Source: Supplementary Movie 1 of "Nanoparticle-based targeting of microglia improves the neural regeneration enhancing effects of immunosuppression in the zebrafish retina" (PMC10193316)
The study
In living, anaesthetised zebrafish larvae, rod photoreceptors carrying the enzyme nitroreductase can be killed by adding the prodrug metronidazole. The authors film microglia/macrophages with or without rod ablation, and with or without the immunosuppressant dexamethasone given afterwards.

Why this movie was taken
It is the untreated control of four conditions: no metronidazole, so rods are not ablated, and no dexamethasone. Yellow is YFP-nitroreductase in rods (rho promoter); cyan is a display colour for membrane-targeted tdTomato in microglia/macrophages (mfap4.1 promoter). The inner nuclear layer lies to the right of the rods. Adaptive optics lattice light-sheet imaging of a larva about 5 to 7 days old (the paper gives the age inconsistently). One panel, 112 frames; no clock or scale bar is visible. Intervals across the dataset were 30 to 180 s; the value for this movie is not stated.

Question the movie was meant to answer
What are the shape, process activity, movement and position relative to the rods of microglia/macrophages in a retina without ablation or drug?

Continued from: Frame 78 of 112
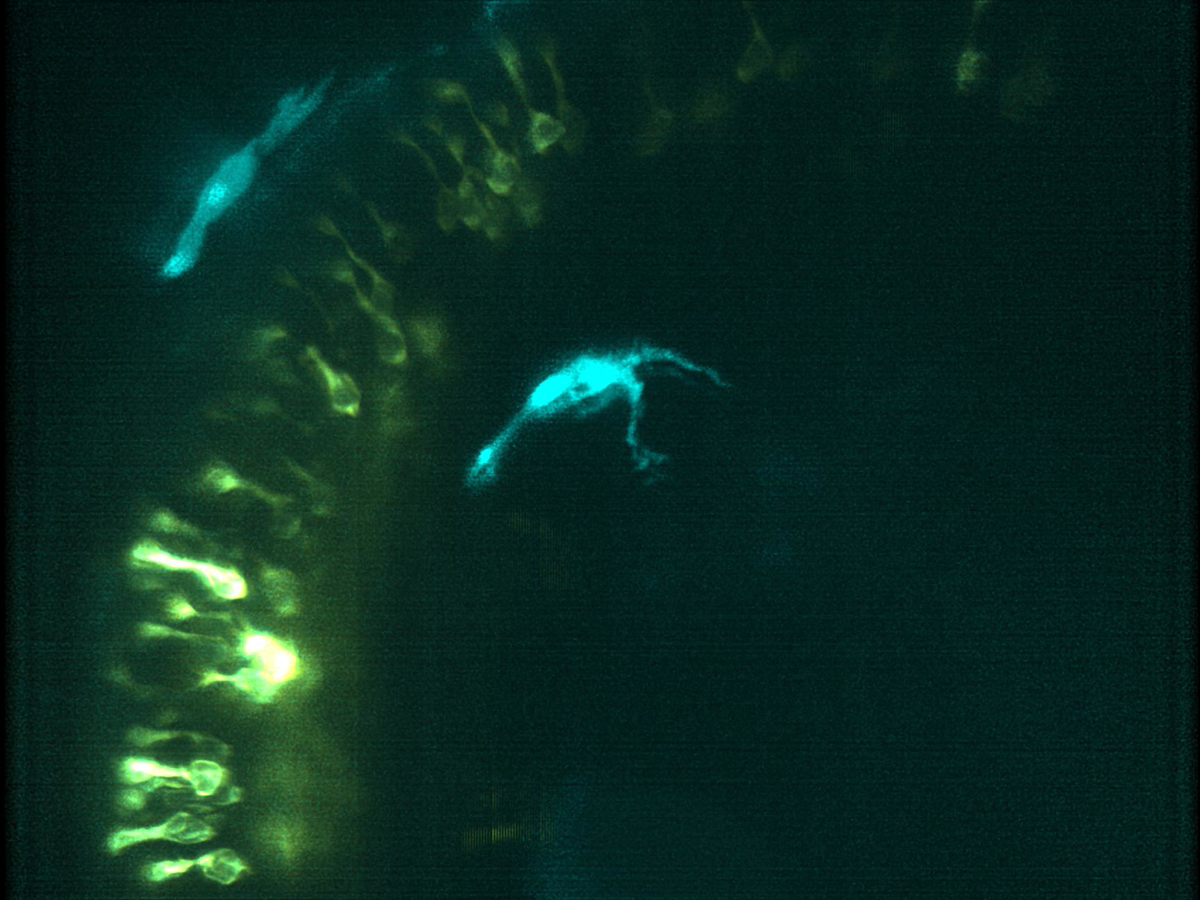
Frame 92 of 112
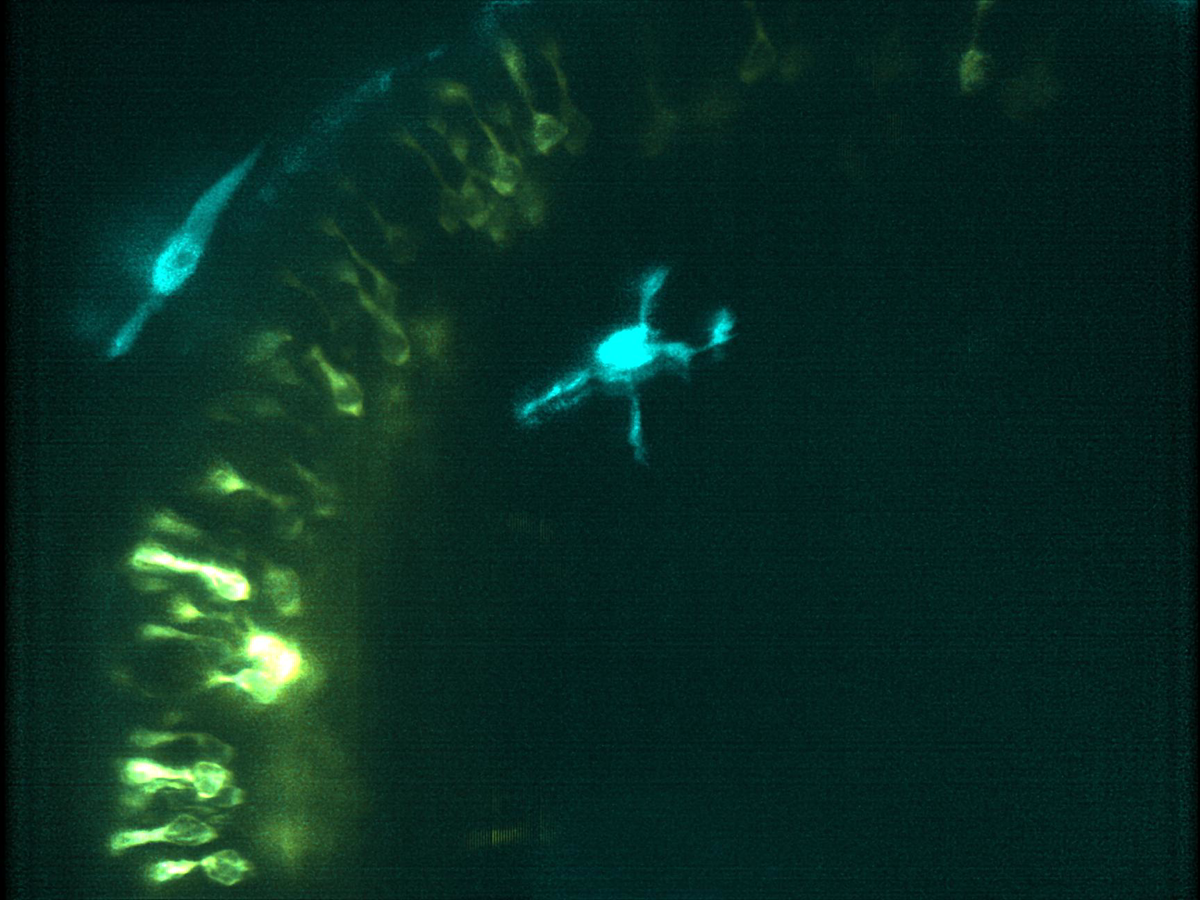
The inner microglial cell gives up its rod-ward polarity and gathers itself inward, away from the rods. The rod-facing process pulls back first, and the two swellings merge into one mass at the inward end. The old inward arm retracts as well, while ruffles on the outward side fold into a loop that quickly collapses. The cell then rounds up and ends with slim processes in four directions. Two are new, one outward and one inward in place of the old arm. The side process never left, and the rod-facing one thins before extending a small foot again. Contraction probably gathered the body before actin assembly built new probes. The loop could have surrounded a neuron or been a phagocytic cup, but no inclusion is clearly retained.

The end I called the emptied rear therefore becomes the gathering point, so front and rear are interchangeable, as expected of patrolling. The rods stay intact and untouched.

The marginal macrophage's reversal was also brief: its slender tip extends again, its bulk follows, and the frayed end draws in. A dark oval in its body is probably the nucleus, though a vacuole is possible.

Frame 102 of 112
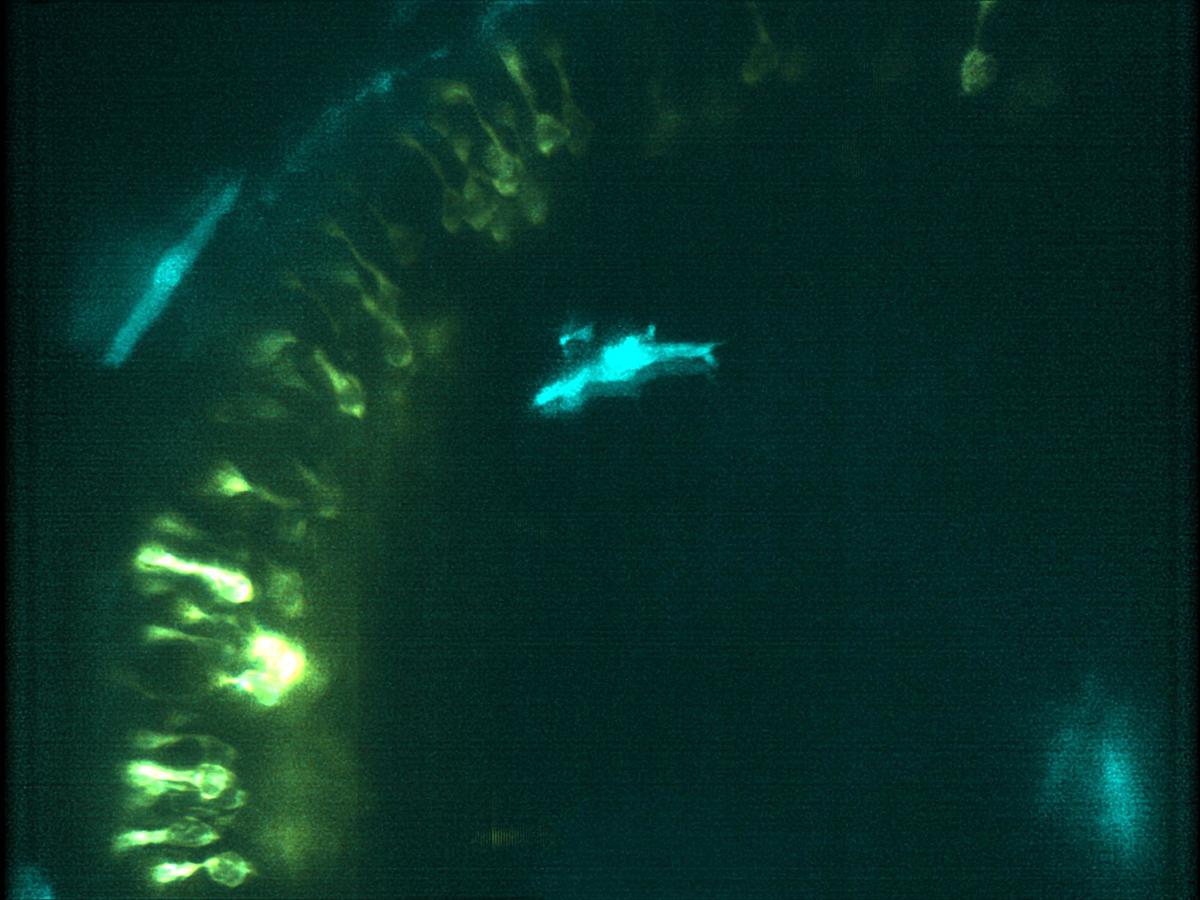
The inner microglial cell trims its four-way search back to one axis, running from the rods toward the inner retina, while its body stays almost in place. One side process collapses quickly, briefly reappears as a curled hook and collapses again; the opposite one thins, becomes beaded and withdraws more slowly. Meanwhile the inward end thickens and throws up short-lived loops and fingers, and the rod-facing tip flares into a foot, then rounds up without advancing. Late on, the rod-facing arm thickens, probably as cytoplasm flows back into it, and a new curled tip appears beside it, apparently detached but probably joined by a shaft outside the imaged plane.

Loops that open and close without a retained inclusion favour ruffling over the phagocytic cup I considered earlier. The rods remain intact and untouched.

A blurred labelled cell appears deep in the eye, its identity uncertain. The marginal macrophage slims into a more even rod: its leading tip wavers but holds its ground, its trailing end draws in, and its bulk spreads out as the dark oval fades from view.

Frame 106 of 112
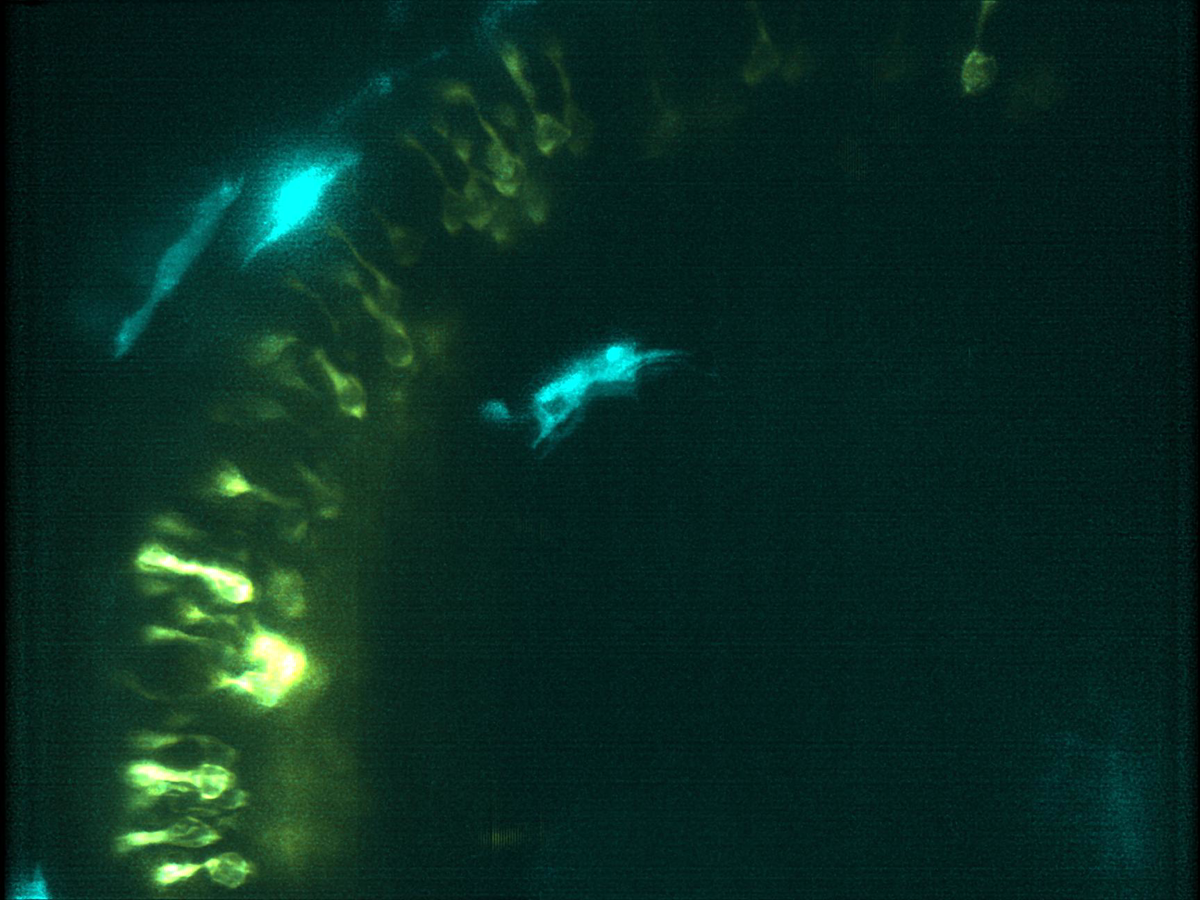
The inner microglial cell swings back toward the rods, feeding its contents into that end while its inward arm tapers and shortens. The blunt rod-facing tip first curls into loops, then sends out a slender process; last, a swollen tip appears closer to the rods, only faintly joined to the cell. Actin assembly probably drives these probes. The curled tip that looked detached shrinks away, leaving a small spike on the body, which supports its being part of this cell. A dark gap persists among the loops while changing shape, so either folded processes around tissue or a forming vacuole is possible.

At the eye's outer margin, another macrophage emerges between the original one and the rods. It broadens in place from a faint streak, so it probably moves into the imaged plane rather than along it. It lies close to the rods' outer ends, where contact cannot be resolved, but they remain intact. The original macrophage thins and dims, and the deep blurred cell fades, probably leaving the plane.

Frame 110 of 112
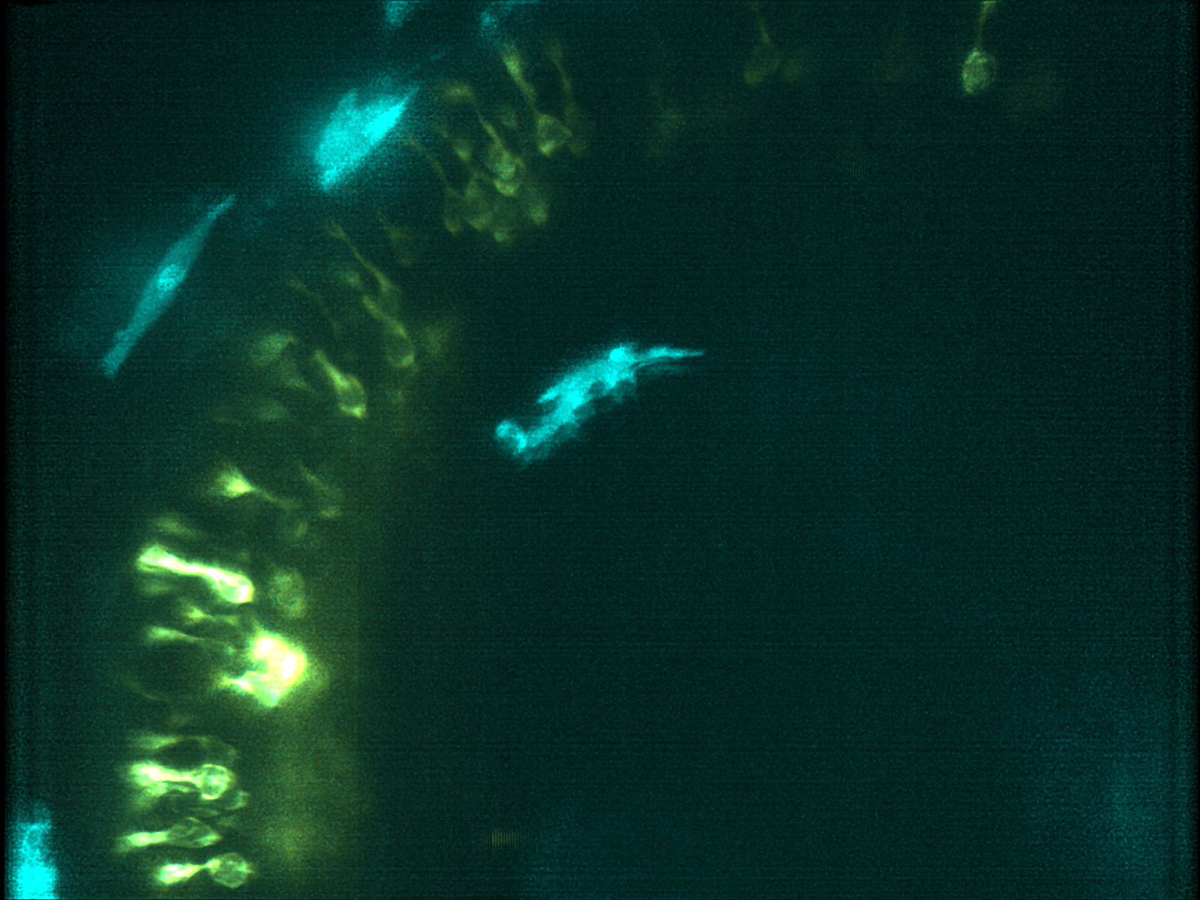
The inner microglial cell drops one rod-ward probe and builds another beside it, so it keeps sampling that side without committing. The swollen tip fades within two frames, by withdrawal or by leaving the imaged plane. The rod-facing end is left as two blunt prongs, and one lengthens into an arm with a curled tip. Cytoplasm probably follows, because this arm thickens while the body hardly moves. The inward arm also lengthens slightly, so the previous tapering was not a lasting release. The dark gap closes up, favouring folded processes over a forming vacuole.

The newer marginal macrophage moves much faster. It rounds up, spreads a thin, broad front along the eye's edge, then pours its bulk into it and frees its rear. It therefore does travel along its layer, even if it first arrived from another depth. The original macrophage slides slightly the opposite way, its central bright oval perhaps internal membranes around the nucleus. Another labelled cell advances into view along the margin. The rods stay intact, and none draws the inner microglial cell into visible contact.

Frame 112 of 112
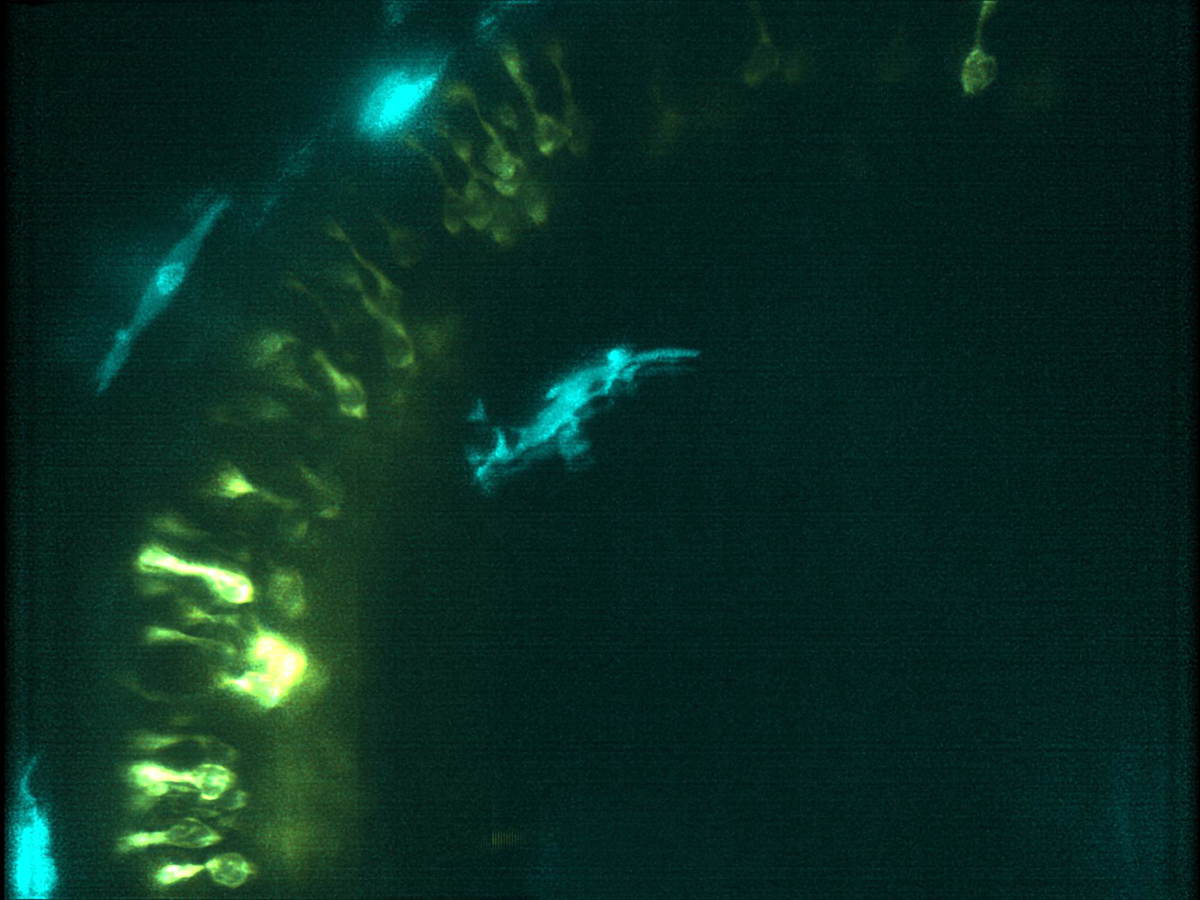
The inner microglial cell pushes its rod-facing front forward again, splitting one probe into several. The curled tip opens into a ruffled foot with a slim side branch, then spreads into short fingers nearer the rods. The side branch's shaft fades, leaving a fragment that looks detached but is probably still joined outside the imaged plane. A looped lobe swells from the cell's flank, while the inward arm stays extended and the body barely moves. Actin assembly is probably active at several sites, with the rear still holding.

The newer marginal macrophage compacts into a dense oval as it advances, with a faint strand behind it, probably a trailing tail. The macrophage entering along the margin sends a slender tip ahead.

The rods remain intact and visibly untouched. Over the whole movie, the one inner microglial cell followed closely stays branched, restless and short-ranged, consistent with surveillance without recruitment to the rods; the marginal cells are smoother and travel along their layer.

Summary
Microglia survey tissue by extending thin processes, then moving their contents into some and withdrawing others. Actin assembly and actomyosin contraction probably drive this, and microtubules may support the thicker branches, as in zebrafish brain microglia (PMC9674339); none of these is labelled here. The movie has no clock; at 30 to 180 s per frame, 112 frames would span about 1 to 5.5 hours.

The inner microglial cell stepped toward the rods (frames 1–18), grew a side process parallel to them (18–31), then sampled in several directions (to 42). It returned to a rod-facing front (52–66), gathered its body inward (78–92), and trimmed its processes to one axis (102) before probing rod-ward again (106–112). Its long inward arm shortened overall. Allowing for slow tissue drift, its body ended roughly one rod length closer to the rods, after losing about half of that gain on the way.

Macrophages at the eye's margin stayed smoother. One mostly shuttled along its layer, while another entered after frame 102 and advanced quickly. The rods kept their outlines throughout, with no clear fragmentation; a few brightened or faded in place, probably because the tissue drifted slightly in depth.

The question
The movie answers this partly. For the one inner cell followed throughout, shape varies between elongated, branched and compact (frames 1, 31, 66, 92, 102), and processes extend and retract continually. Its body moves back and forth with a modest net shift toward the rods (1, 66, 102, 112). It stays inward of them, without visible contact, probably in the inner retina; its tips come within about a third of a rod length of the nearest visible rod (60, 112). This fits surveillance without recruitment, although a weak rod-ward cue is not excluded. Marginal cells are smooth or spindle-shaped and travel along the outer edge (1, 31, 112), so they probably form a separate population. One inner cell, no known time or length scale and no comparison condition mean that speeds, typical behaviour and drug or ablation effects cannot be judged.

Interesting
1. The inner cell's rod-facing tip repeatedly stops short of the rods (52–66, 112). The synaptic layer beneath the photoreceptors may resist entry, or healthy rods may simply offer no cue. In younger zebrafish, at 54 hours, microglial precursors occupied all of the retina except that layer (PMC8651297). Confidence is low. Labelling the layers and tracking tips in several fish, then killing a single rod by laser, would separate these.

2. Front and rear seem interchangeable: contents flow rod-ward (52–66), inward (78–92), then rod-ward again (106–112). Competition between protrusions could let the cell search without leaving its territory. I am fairly confident of the reversals, but not of the mechanism. Actin, myosin and microtubule reporters, with local photoactivation of Rac, would test it.

3. Marginal cells look smooth and move along one path, while the inner cell branches. Confinement between tissue layers or a different cell identity could explain this. The contrast is clear, but its cause is uncertain. Microglia-specific reporters, vessel and layer labels, and lineage tracing would distinguish them.

